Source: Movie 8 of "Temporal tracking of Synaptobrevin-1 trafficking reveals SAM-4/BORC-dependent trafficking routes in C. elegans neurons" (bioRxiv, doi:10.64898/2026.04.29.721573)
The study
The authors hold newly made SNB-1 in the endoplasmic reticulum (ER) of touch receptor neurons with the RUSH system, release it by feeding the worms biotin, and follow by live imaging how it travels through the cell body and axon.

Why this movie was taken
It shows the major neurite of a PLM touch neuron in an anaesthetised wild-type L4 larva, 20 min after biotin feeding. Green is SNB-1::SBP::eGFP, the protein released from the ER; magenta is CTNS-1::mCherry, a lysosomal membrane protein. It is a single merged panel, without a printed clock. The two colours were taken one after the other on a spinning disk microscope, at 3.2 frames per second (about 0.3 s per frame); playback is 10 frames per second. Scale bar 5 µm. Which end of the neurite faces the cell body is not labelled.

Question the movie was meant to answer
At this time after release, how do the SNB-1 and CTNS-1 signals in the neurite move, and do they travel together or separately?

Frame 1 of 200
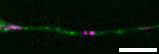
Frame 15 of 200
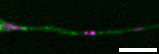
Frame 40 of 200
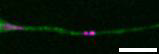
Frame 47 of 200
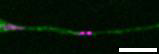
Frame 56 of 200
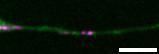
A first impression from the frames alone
Two CTNS-1 compartments move as one unit with near-constant spacing and return to their starting place. Frames show two compact CTNS-1 signals about 0.9 µm apart that creep, run about 1 µm toward the thick end (about frames 109-126), wait, then run back near their first position by frame 200, with little change in spacing. The CTNS-1 carrier and thick-end body do not share the displacement, so it is not whole-worm drift. Inference: two lysosomes linked by a contact or thin membrane bridge, or one dumbbell-shaped organelle, held by something spring-like or by balanced opposing motors. Independent motor attachment to two free organelles should let the spacing wander. The background does not predict linked lysosomal pairs or a return to a home position.

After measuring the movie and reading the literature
Two joined lysosome spots shuffle together in neurite
In one worm touch neuron, two lysosome-marker spots about 0.9 micrometres apart move back and forth as one body for a minute, but nothing shows that they are pulled back to a home position.

Three things are missing. Whether membrane joins the two spots, and which motors move them, cannot be tested here. The test for a home position came out negative. And no second pair exists: 0 of 1 comparable neurite movies shows one. The claim is limited to one pair in one animal.

In that pair, the two bright CTNS-1 spots move as one. Fits in 200 of 200 frames give a separation of 0.889 µm with SD 0.056 µm, while each spot travels 1.3-1.5 µm. In 6 of 6 excursions both go the same way by nearly the same amount, without lead or lag; no surrogate of 5000, made by giving one spot the same steps in shuffled order, keeps so tight a spacing. A green stretch of the neurite stays within 0.05 µm on average while the pair is displaced by about 1 µm. Two separate CTNS-1 spots in Movie 9 step independently.

Some measurements cut the other way. A faint CTNS-1 carrier 1.3-3 µm away shows weakly correlated steps in two periods (+0.35, +0.46), so a little local motion may be shared; it moves oppositely in the two largest runs, and its gap to the pair varies ten times more than the pair spacing. The spacing also drifts from about 0.82 to 0.96 µm, but simulated compression of a rigid pair can give similar drift.

The best reading is one mechanically coupled lysosomal body, about 85%: two lysosomes in contact, two joined by a neck, or one long lysosome with bright ends. The light between the spots is what two blurred spots give alone (216 against 210). Thin CTNS-1 threads do join CTNS-1 bodies in the cell body in the paper's Fig. 1B, which makes a bridge plausible, not shown.

The pair ends 0.14 µm from its start, but is no more mean-reverting than a resampled random walk (p=0.37), and rests about 5 s at full displacement without net return. Runs, pauses and reversals by opposing motors would suffice (inference; PMC10662051, abstract only).

Fig. 2A appears to plot this neurite mirrored, with the pair fused into one band and traced as one line. The shift and return are therefore printed; the doublet is not described in the text I read. The nearest opened paper, PMC11081264, has CTNS-1 compartments moving both ways in this neurite; what remains new is only the fixed spacing of one pair. Raw two-colour data and bleaching one member would decide between linked pair and single organelle.

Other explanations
1) Whole-worm or stage motion: static green landmark; under 2%.
2) Local cytoplasmic flow or a shared microtubule carrying two unlinked lysosomes: of 5 excursions with a carrier position, the carrier moves clearly the same way in 2 (53-62: +0.25; 78-83: +0.74 µm), barely in 1 (68-78: -0.05) and opposite in the 2 largest (116-126: +0.37; 144-165: -0.17). Weak local sharing possible, but does not explain the large runs; about 8%.
3) Two unlinked lysosomes confined in one narrow pocket: would need near-identical steps; about 5%.
4) One long lysosome with bright ends: not separable from a linked pair; about 40% within the coupled class.
5) Compression or display making the doublet: the dip travels with the pair across the 8-pixel grid and other spots are not doubled; under 2%. Compression probably does contribute to spacing fluctuation.
6) Elastic tether or home site: 15%; six excursions in 62 s are too few to exclude it.
7) Pushing by passing carriers: one leftward run coincides with the carrier crossing leftward and one rightward run with a green vesicle; flanking green does not correlate with velocity (r 0.02, -0.05). Not established.

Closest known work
Nearest opened: PMC11081264 (keyword passages): same lab, neuron and CTNS-1 marker; CTNS-1 compartments move both ways, mostly retrograde, in the proximal PLM neurite. Left as new: two resolved spots holding 0.9 µm spacing while moving, in one cell.
PMC8186482 (opened, passages): EM of hourglass late endocytic organelles joined by pores and tethers; same kind of linkage, but SNARE-knockout HeLa cells and no co-motion.
PMC4674899 (opened, passages): elastic tethering of axonal endosomes with fast recoil; there laser/nanoparticle induced, unlike the slow stepped return here.
PMC10662051 (abstract only): vesicles with dynein and kinesin show runs, pauses and reversals without regulators.
PMC8316374 (abstract only): SNX19 tethers endolysosomes to ER and lowers motility; not tested here.

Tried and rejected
Spring test: no support. Bridge test: no excess light in the valley. Lasting merger with the carrier: pair magenta rises from 5650 to 7293 during crossing, then 5920 (SD 249), so no large retained signal; it is 6528 in frames 126-142, when the faint carrier lies close, and 5870 at the end. Push by passing green vesicles: no general correlation. Drift shared with the faint carrier: smoothed-step r 0.07 and position r -0.13, but a local fit gives 5-frame r +0.35 and +0.46 in two periods, so "no sharing" is softened to "not the large runs". In frames 127-143 both are paused, with gap SD only 0.068 µm, so that period alone could not tell linked from unlinked. Movie 4 and 15 crops uninformative; Movie 2 has no comparable pair.

